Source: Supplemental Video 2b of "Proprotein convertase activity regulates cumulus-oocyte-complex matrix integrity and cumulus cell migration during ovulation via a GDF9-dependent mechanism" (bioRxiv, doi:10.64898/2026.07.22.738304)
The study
The authors use PCI, a pan-inhibitor of the proprotein convertases (PCSKs, enzymes that cleave other proteins), on mouse follicles and cumulus-oocyte complexes (COCs; the oocyte with its surrounding cumulus cells) to ask what these enzymes do during ovulation.

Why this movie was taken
It belongs to the test of the egg itself. CD-1 mouse COCs were matured in vitro for 12 h with PCI (10 µM), washed, put with sperm for 6 h, washed again and moved to KSOM embryo medium in an EmbryoScope+ time-lapse incubator. This file is labelled PCI; the comparison groups (in vitro matured control, in vivo matured control) are not in it. Brightfield, no fluorescent marker. Layout: 16 separate microwells in a 4 × 4 grid, Wells 1–16, each with its own clock, running from about 6.8 to 120.6 h. What the clock counts from is not stated; it may be the mixing with sperm. Frame interval for this culture and scale are not stated.

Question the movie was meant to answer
What happens in each well over about five days of culture after IVF, when the eggs had been matured with PCI?

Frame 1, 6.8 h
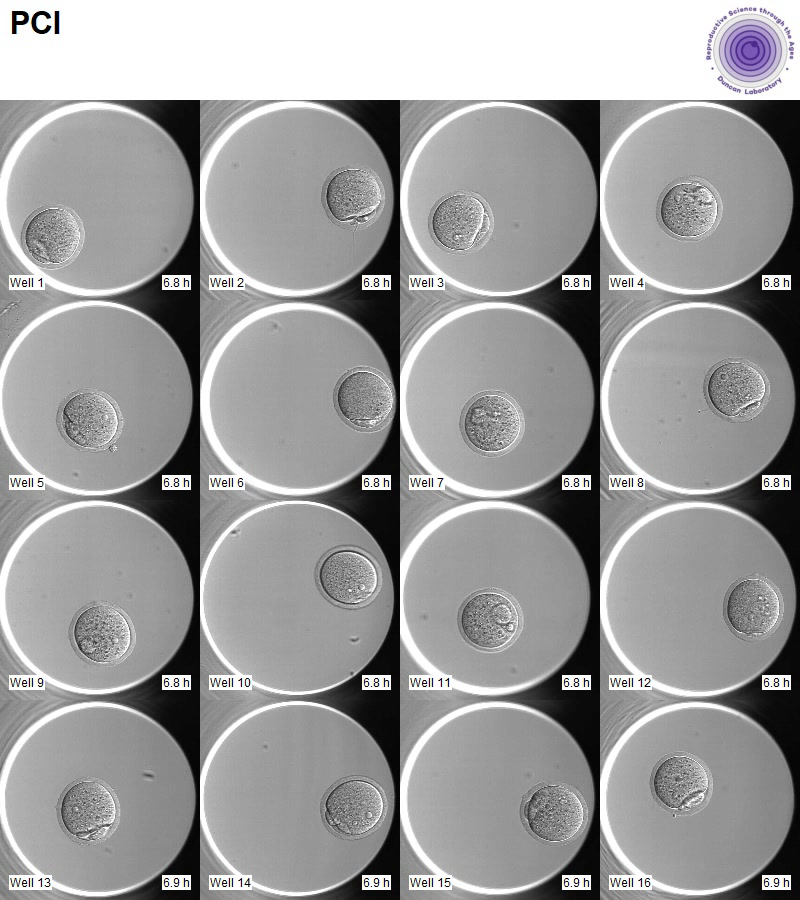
Each well holds a single mouse egg, still one cell, inside its zona pellucida, the glycoprotein coat that sperm must cross. The cumulus cells are gone, stripped away during insemination and washing. Normally, a matured egg waits in metaphase II with one polar body. Sperm fusion sets off calcium oscillations that finish meiosis, release a second polar body and let two pronuclei form. Mouse zygotes then cleave at roughly a day, switch on their genome mainly at the two-cell stage, compact around eight cells and pump fluid to form a blastocyst by day four or five.

These eggs matured while PCI blocked the proprotein convertases, so the culture tests whether they can still be fertilised and carry development forward on the proteins and mRNAs stored during maturation. With no control wells here, the movie can show what they achieve but not by itself what PCI changed.

At this point all 16 are uncleaved, with rounded, granular cytoplasm and no obvious lysis. Small cell-like bodies press against the egg in the gap beneath the zona, clearest in Wells 2, 3, 8, 13 and 16, and are probably polar bodies. Smooth round bodies inside the cytoplasm, two each in Wells 10 and 14 and single in Wells 8 and 13, could be nucleoli of pronuclei, but no pronuclear envelope is resolved, so fertilisation remains unproven; a thin filament at Well 2's zona may be a sperm tail.

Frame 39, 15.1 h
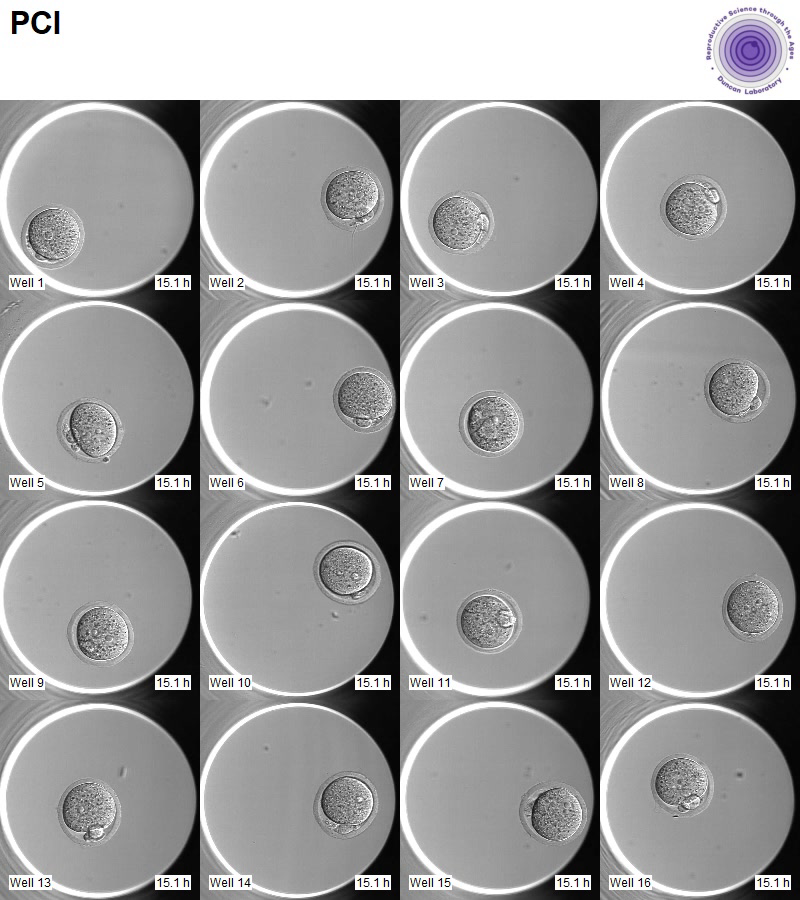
All 16 eggs are still single cells, which is not a delay: if the clock counts from sperm mixing, mouse zygotes normally spend these hours with two pronuclei, replicating DNA and moving them toward the centre on actin and microtubules, before the first mitosis. Well 10 fits this best, because its two round bodies, which began near the cortex, now lie deeper in the cytoplasm. They are probably nucleoli inside pronuclei, though vacuoles could look similar. Wells 1, 13 and 14 each hold one clear candidate and Well 16 two small ones near its centre, while the bodies in Wells 8 and 11 have faded or left the focal plane.

At the surface, the flattened bodies beneath the zona in Wells 3, 4, 8, 13 and 16 have become rounder and more distinct, supporting their reading as polar bodies. The space around several eggs is also easier to see, notably in Wells 8, 10 and 14, probably as the cortex relaxes or the egg turns. Well 5 became oval early and stayed so, with no cleavage furrow. None has clearly lysed, so the eggs are surviving, but an unfertilised egg could look much the same until cleavage.

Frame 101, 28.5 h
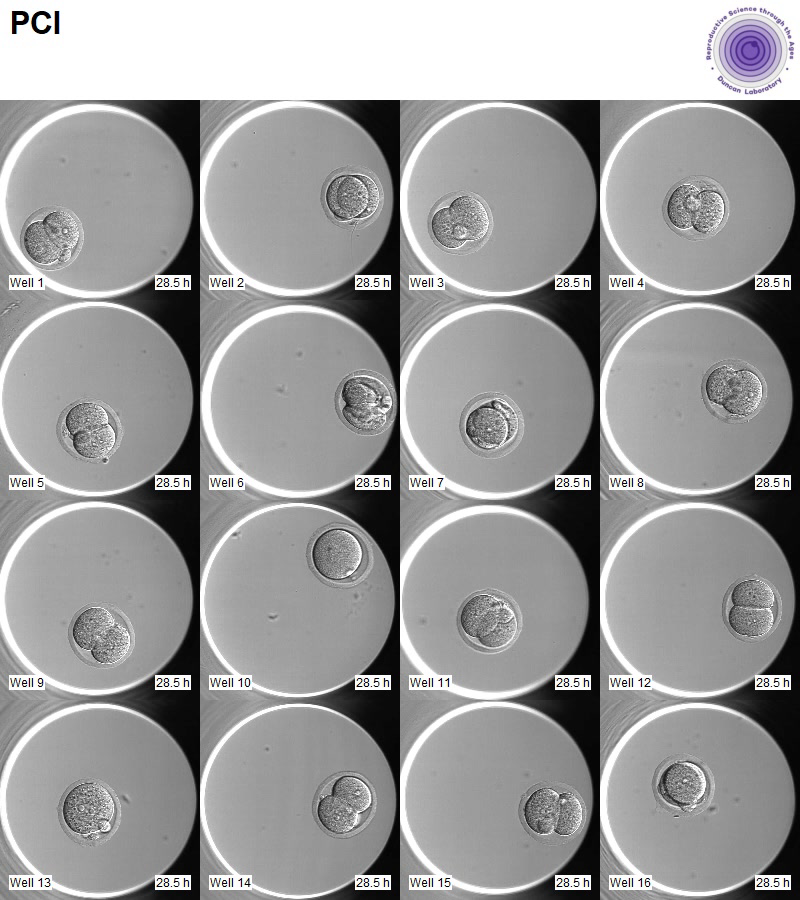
Fourteen of the 16 eggs have now completed a first mitosis, the best evidence so far that PCI-matured eggs can be fertilised and cleave, although parthenogenetic activation could also produce two cells. The round inner bodies behave like pronuclear nucleoli: Well 14's vanishes between 17.5 and 17.9 h and the egg cleaves about three hours later, as expected when the pronuclear envelopes break down for mitosis.

Well 16 goes first, ruffling and dividing from 17.3 h, then Well 4 by 18.3 h, Wells 2, 3 and 9 by 19.0 h, Wells 5, 7, 11 and 12 by 19.6 h, Wells 8 and 15 by 20.5 h and Wells 1 and 14 by about 21.4 h. Wells 2, 7 and 16 are seen almost end-on, so one blastomere hides most of the other. An actomyosin ring normally makes this cut midway across the spindle, giving the near-equal blastomeres seen in Wells 5, 9 and 12. Well 6 divides last, at about 27 h, and sheds a cluster of fragments beside its cells.

Well 10's two bodies vanish in place between 17.0 and 17.9 h, alongside Well 14's, yet no furrow follows. It probably entered mitosis and failed to divide. Well 13 also stays whole, but its nucleolus-like bodies persist, as if held in interphase.

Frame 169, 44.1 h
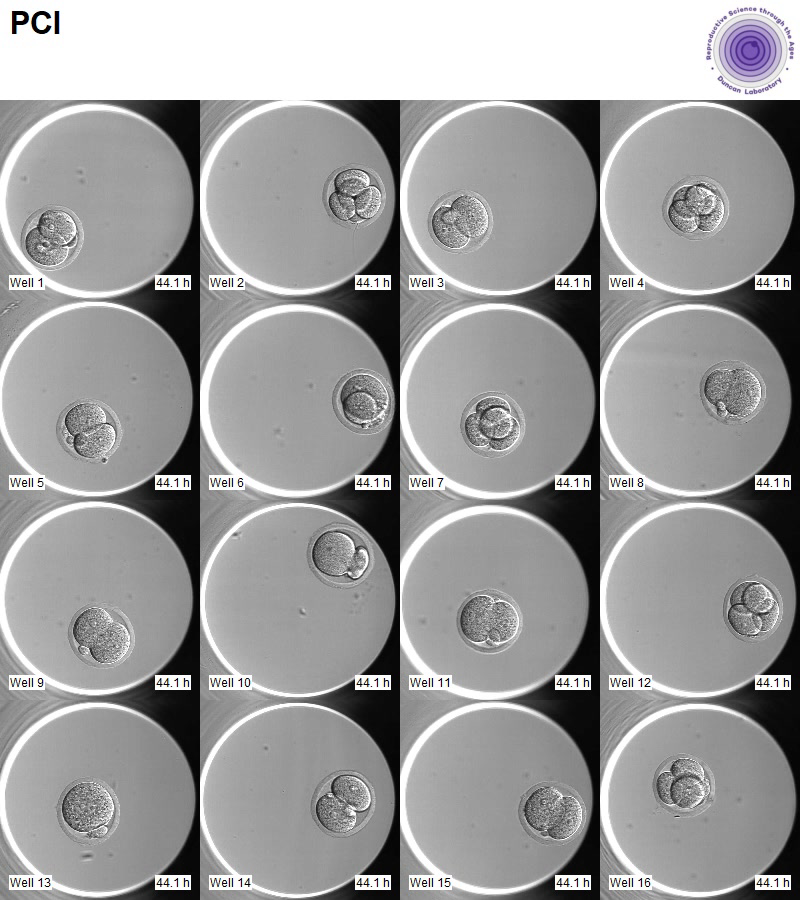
Five embryos (Wells 2, 4, 7, 12 and 16) have now completed a second round of cleavage, showing three or four similar blastomeres. Wells 2, 4 and 16 begin at about 41 h, and Wells 7 and 12 follow at about 43 h. Wells 4 and 12 spent about 23 h at the two-cell stage, in keeping with the long mouse second cycle. In other work, this cycle includes major genome activation, which later cleavage needs as maternal mRNAs are degraded, so these embryos have probably activated theirs.

Wells 1, 3, 5, 8, 9, 11, 14 and 15 remain at two cells, with round nucleolus-like bodies in several blastomeres, perhaps just slower; arrest cannot yet be called. Well 6 settles into two large unequal cells with fragments, suggesting abnormal cleavage rather than lysis. Well 10 stays quiet and spherical until about 38.8 h, then pushes out lobes on one side that change shape from hour to hour. That looks like cortical contraction or fragmentation and not a midline division. Well 13 stays single-celled, still showing a nucleolus-like body, so its first cell cycle is greatly prolonged.

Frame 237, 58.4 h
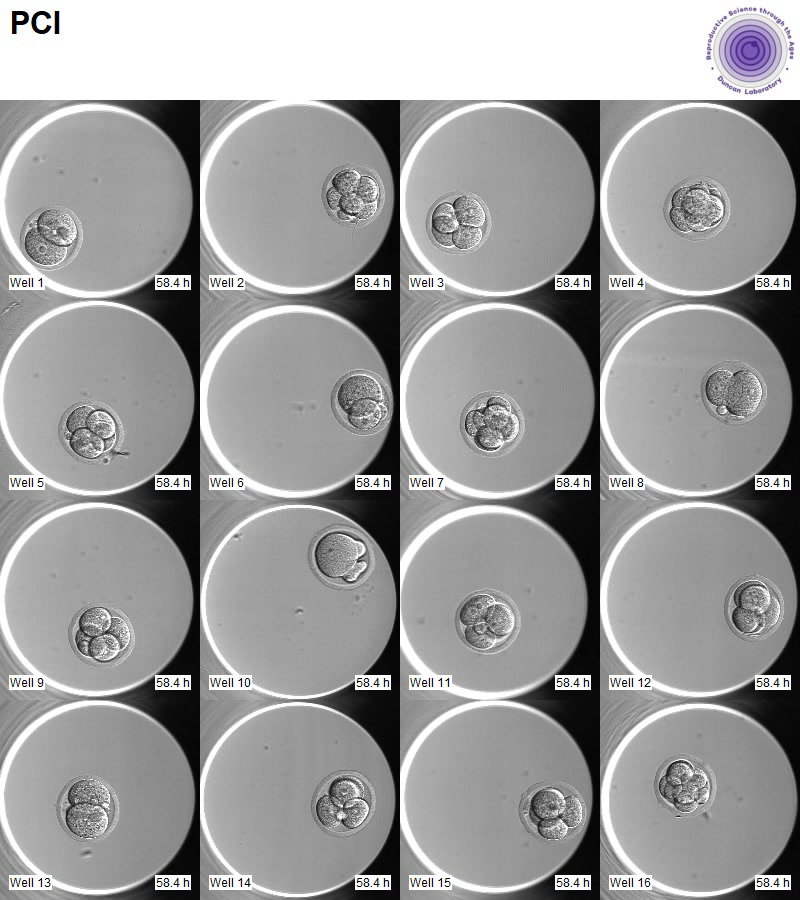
Genome activation has probably succeeded in most embryos, because six of the lingering two-cell embryos now resume cleavage. Well 5 divides at about 45.4 h, Well 14 at 47.7 h, Wells 11 and 15 at 48.7 h, Well 3 at about 50 h and Well 9 at about 51.7 h, so they were slow, not arrested. Their blastomeres often divide out of step, leaving three cells for a time.

The leaders enter the third round: Wells 4 and 16 have more, smaller cells by about 53 h, and Wells 2 and 7 by about 56.5 h. Well 4's roughly 12 h at four cells fits the shorter mouse third cycle. Cytoplasm is being partitioned without clear growth. Most outlines remain lobed, but Well 4's cells begin to flatten against one another by 58.4 h, the first hint of compaction. Well 12 still looks four-celled.

Well 13's nucleolus-like body vanishes at about 44.2 h, and the egg cleaves into two near-equal cells at 46.8 h. Since that body had been present since the start, a very late first mitosis fits better than late activation. Wells 1 and 8 stay at two cells, so arrest is possible. Well 10's lobes shift without orderly cleavage, and Well 6 remains uneven.

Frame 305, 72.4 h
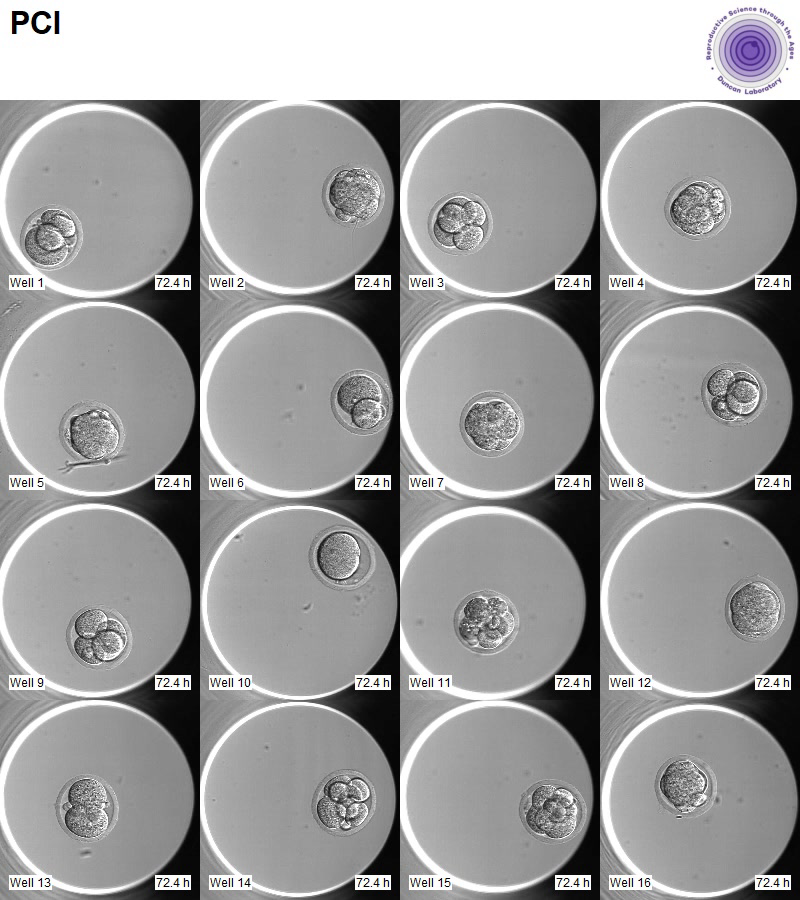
Compaction is now under way in the leading embryos. Well 4 flattens first, nearly smooth by 59.8 h, then loosens between about 60.7 and 63 h as cells round up, probably for the next division, and tightens again with small cells or fragments left outside. Blastomeres in Wells 2, 7 and 16 flatten against one another from about 61–65 h. Well 12 follows within hours of its third cleavage, by about 64 h, and Well 5 by about 68 h. By 72.4 h most cell borders in these embryos are hard to see. In other work, E-cadherin adhesion and cortical actomyosin tension drive compaction as outer cells polarise. E-cadherin is known to be matured by convertase cleavage, so enough functional adhesion protein is probably present after PCI washout, though nothing here reports it.

Slower embryos still cleave: Wells 11, 14 and 15 gain cells but stay lobed, with Well 11 becoming coarsely granular from about 71 h, perhaps stressed. Wells 3 and 9 remain near four or five cells. Well 8's two blastomeres divide at about 62.5 and 65.4 h, making four cells, and one of Well 1's divides at 65.4 h, so both were slow rather than arrested.

Well 10's lobes merge back into one sphere by about 72 h, so they were connected protrusions and not separated fragments. Well 13 stays at two cells and Well 6 remains uneven.

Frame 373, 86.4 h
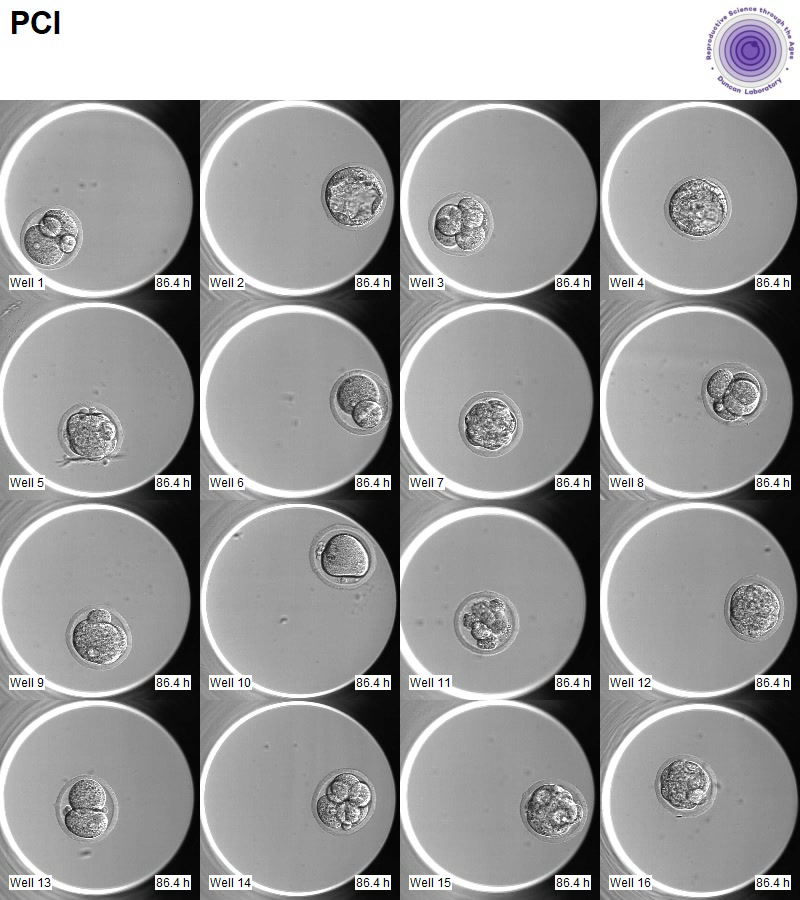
The first embryos are now forming a blastocoel, which means their outer cells are acting as a sealed, fluid-pumping epithelium. Well 2 shows a rounded clear space by about 83 h that spreads through much of the embryo, pushing it toward its zona by 86.4 h. Well 4 also gains pale areas from about 84 h as its outline smooths. In other work, trophectoderm Na⁺/K⁺-ATPase draws in water behind tight junctions. Wells 5, 7, 12 and 16 remain morula-like. Well 5 has a rounded clearing that could be a vacuole or an early cavity, and the small round body at Well 16's edge is a cell or fragment left outside at compaction.

Well 9 makes its third cleavage at about 74–75 h and turns into a compact mass by about 78 h, later with one cell or fragment outside. Well 15 tightens by about 80 h but excludes one cell, and large round clear vesicles appear in the mass, probably vacuoles since no common cavity forms. Wells 3 and 14 stay lobed. Wells 1 and 8 remain few-celled and uneven. Well 11 breaks into coarse shrunken fragments, probably degenerating.

Well 10 extends a lobe again from about 80 h and withdraws it by 86.4 h, suggesting its cortex is still contractile without cleaving. Wells 6 and 13 remain stalled.

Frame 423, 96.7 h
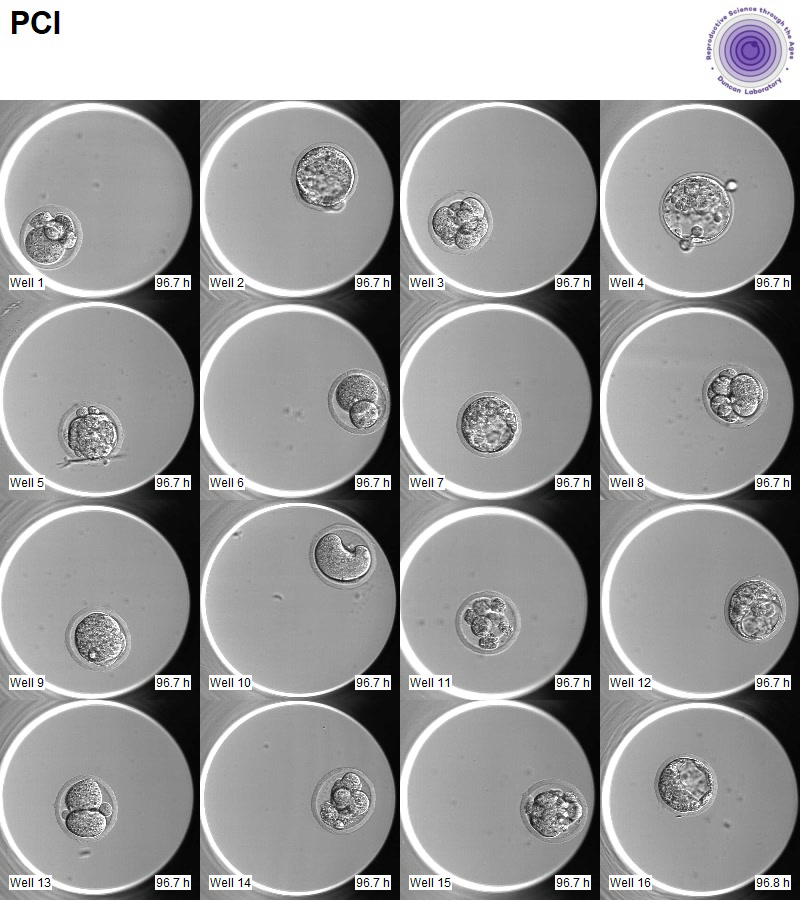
The blastocysts are now pressing on and beginning to breach their zonae. Well 4 swells as pumped fluid enlarges its cavity: its zona widens by about 14% between 88 and 93 h and thins, and small round protrusions appear outside it, one at 92 h and a second at about 93.6 h. Well 2 already pushes out a vesicle by 87.4 h, which swells, withdraws by about 90 h and re-forms, suggesting a contractile trophectoderm bleb. In other work, such projections and zona-softening proteases precede hatching; escape through a pre-existing zona hole is also possible.

Cavitation spreads to three more morulae: Well 16 opens a blastocoel at its edge by 94.4 h and Well 7 gains a clear area by 95.7 h. Well 12 shows rounded clearings from about 94 h, either early cavities or vacuoles. Well 9 becomes a smooth morula, while Well 5 remains compact without a clear blastocoel. Well 15 keeps its round vesicles.

Well 8's four cells start dividing again at about 89.5 h, giving about seven unequal cells by 92 h, so it was still cycling. Well 14 goes the other way: one blastomere turns coarsely granular from 87 h and disintegrates by about 92 h. Wells 1, 3 and 8 remain uncompacted. Well 10 rounds up, then folds into a crescent from about 94 h, still without cleaving. Wells 6, 11 and 13 make no clear progress.

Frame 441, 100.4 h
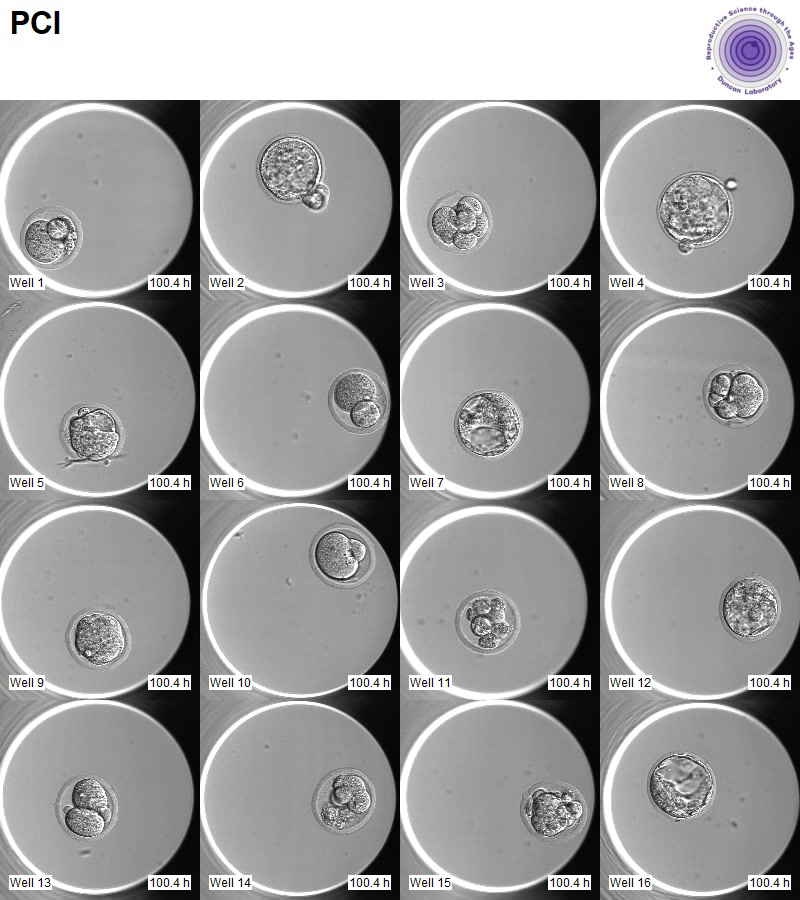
Trophectoderm pumping is now turning more embryos into blastocysts, while Well 2 is herniating through its zona. Its protrusion grows from a low bump into a rounded, textured lobe on a narrow neck by 99.2 h and persists as the embryo rolls, so cells are probably squeezing through a small opening, beyond the simple bleb I suggested. Most of the embryo is still inside, so it has not hatched. Well 4's outside bodies barely change, and its cavity remains swollen.

Well 7's clear area enlarges from about 97.4 h, and by 99.8 h one large oval cavity has pushed the cells aside, probably as smaller fluid pockets merge. Well 16 stretches its zona by about 10% to a peak near 100.4 h. Well 12 fills its zona and widens it by about 8% by 98.3 h, then recoils, so its clearings are probably fluid cavities under pressure and not vacuoles. Well 5 gains a clear area beneath its small outer cells, a likely early cavity.

Well 9 stays a morula. In Well 8 the border between its two largest cells fades from about 97 h until they share one outline, either local adhesion or a division that failed and reversed. Well 10's crescent closes into a large body with a smaller lobe, again reshaping its cortex rather than clearly cleaving. Wells 3, 6, 11 and 13 show no clear advance.

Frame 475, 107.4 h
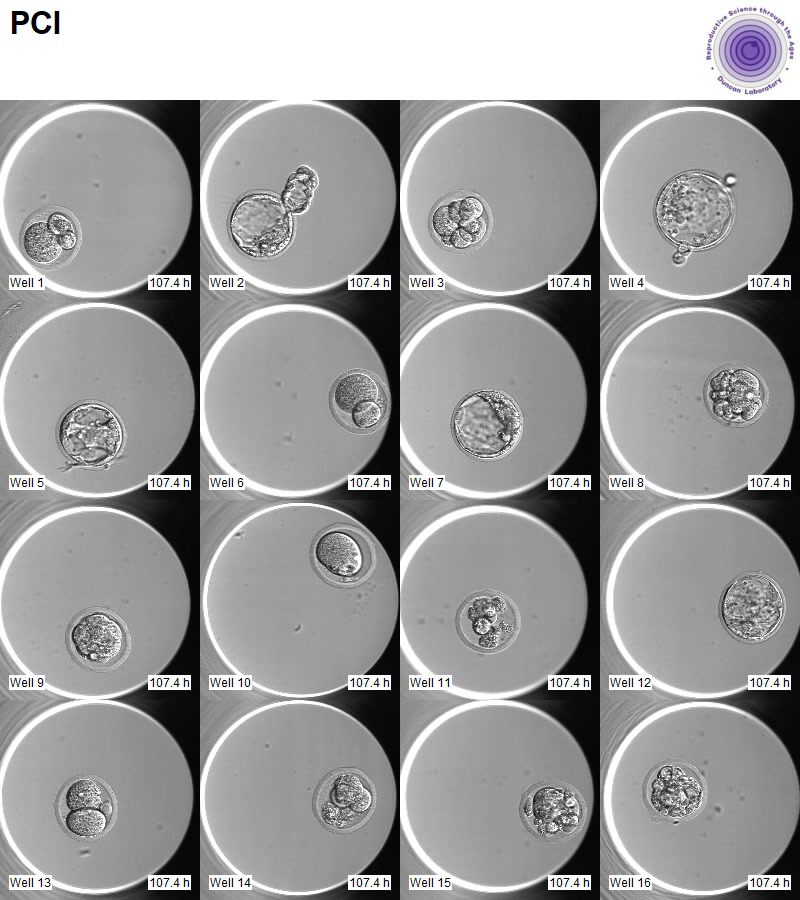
The blastocysts are now working as hydraulic shells, filling while their epithelium stays sealed and deflating when it leaks or contracts. Well 7's cavity expands until about 104.3 h, dips abruptly and refills, leaving a cell cap to one side that is probably the inner cell mass. Well 16 pulls away from its zona from 103.7 h, shrinks to a lumpy mass by about 105 h and has not refilled by 107.4 h. Well 12 fills its thinning zona and holds a small vesicle outside it from 102.7 to 104.5 h; by the next frame the embryo has deflated and the vesicle is gone from view, and it is refilling within an hour or so. Such recoil shows its clearings were fluid under pressure. Mouse blastocysts often collapse and recover, so none of this need be death.

Well 2's hernia swells, shrinks, then lengthens into a multicellular column from about 105 h, supporting hatching through a narrow opening. Well 4's lower outgrowth also lengthens. Well 5's cavity is now plain, crossed by cellular strands.

Well 8's single large body breaks into several smaller cells from about 105 h, and Well 3 probably adds cells, but both are uncompacted. Well 9 remains a morula. Well 10 becomes one body again, while Wells 6 and 13 remain stalled.

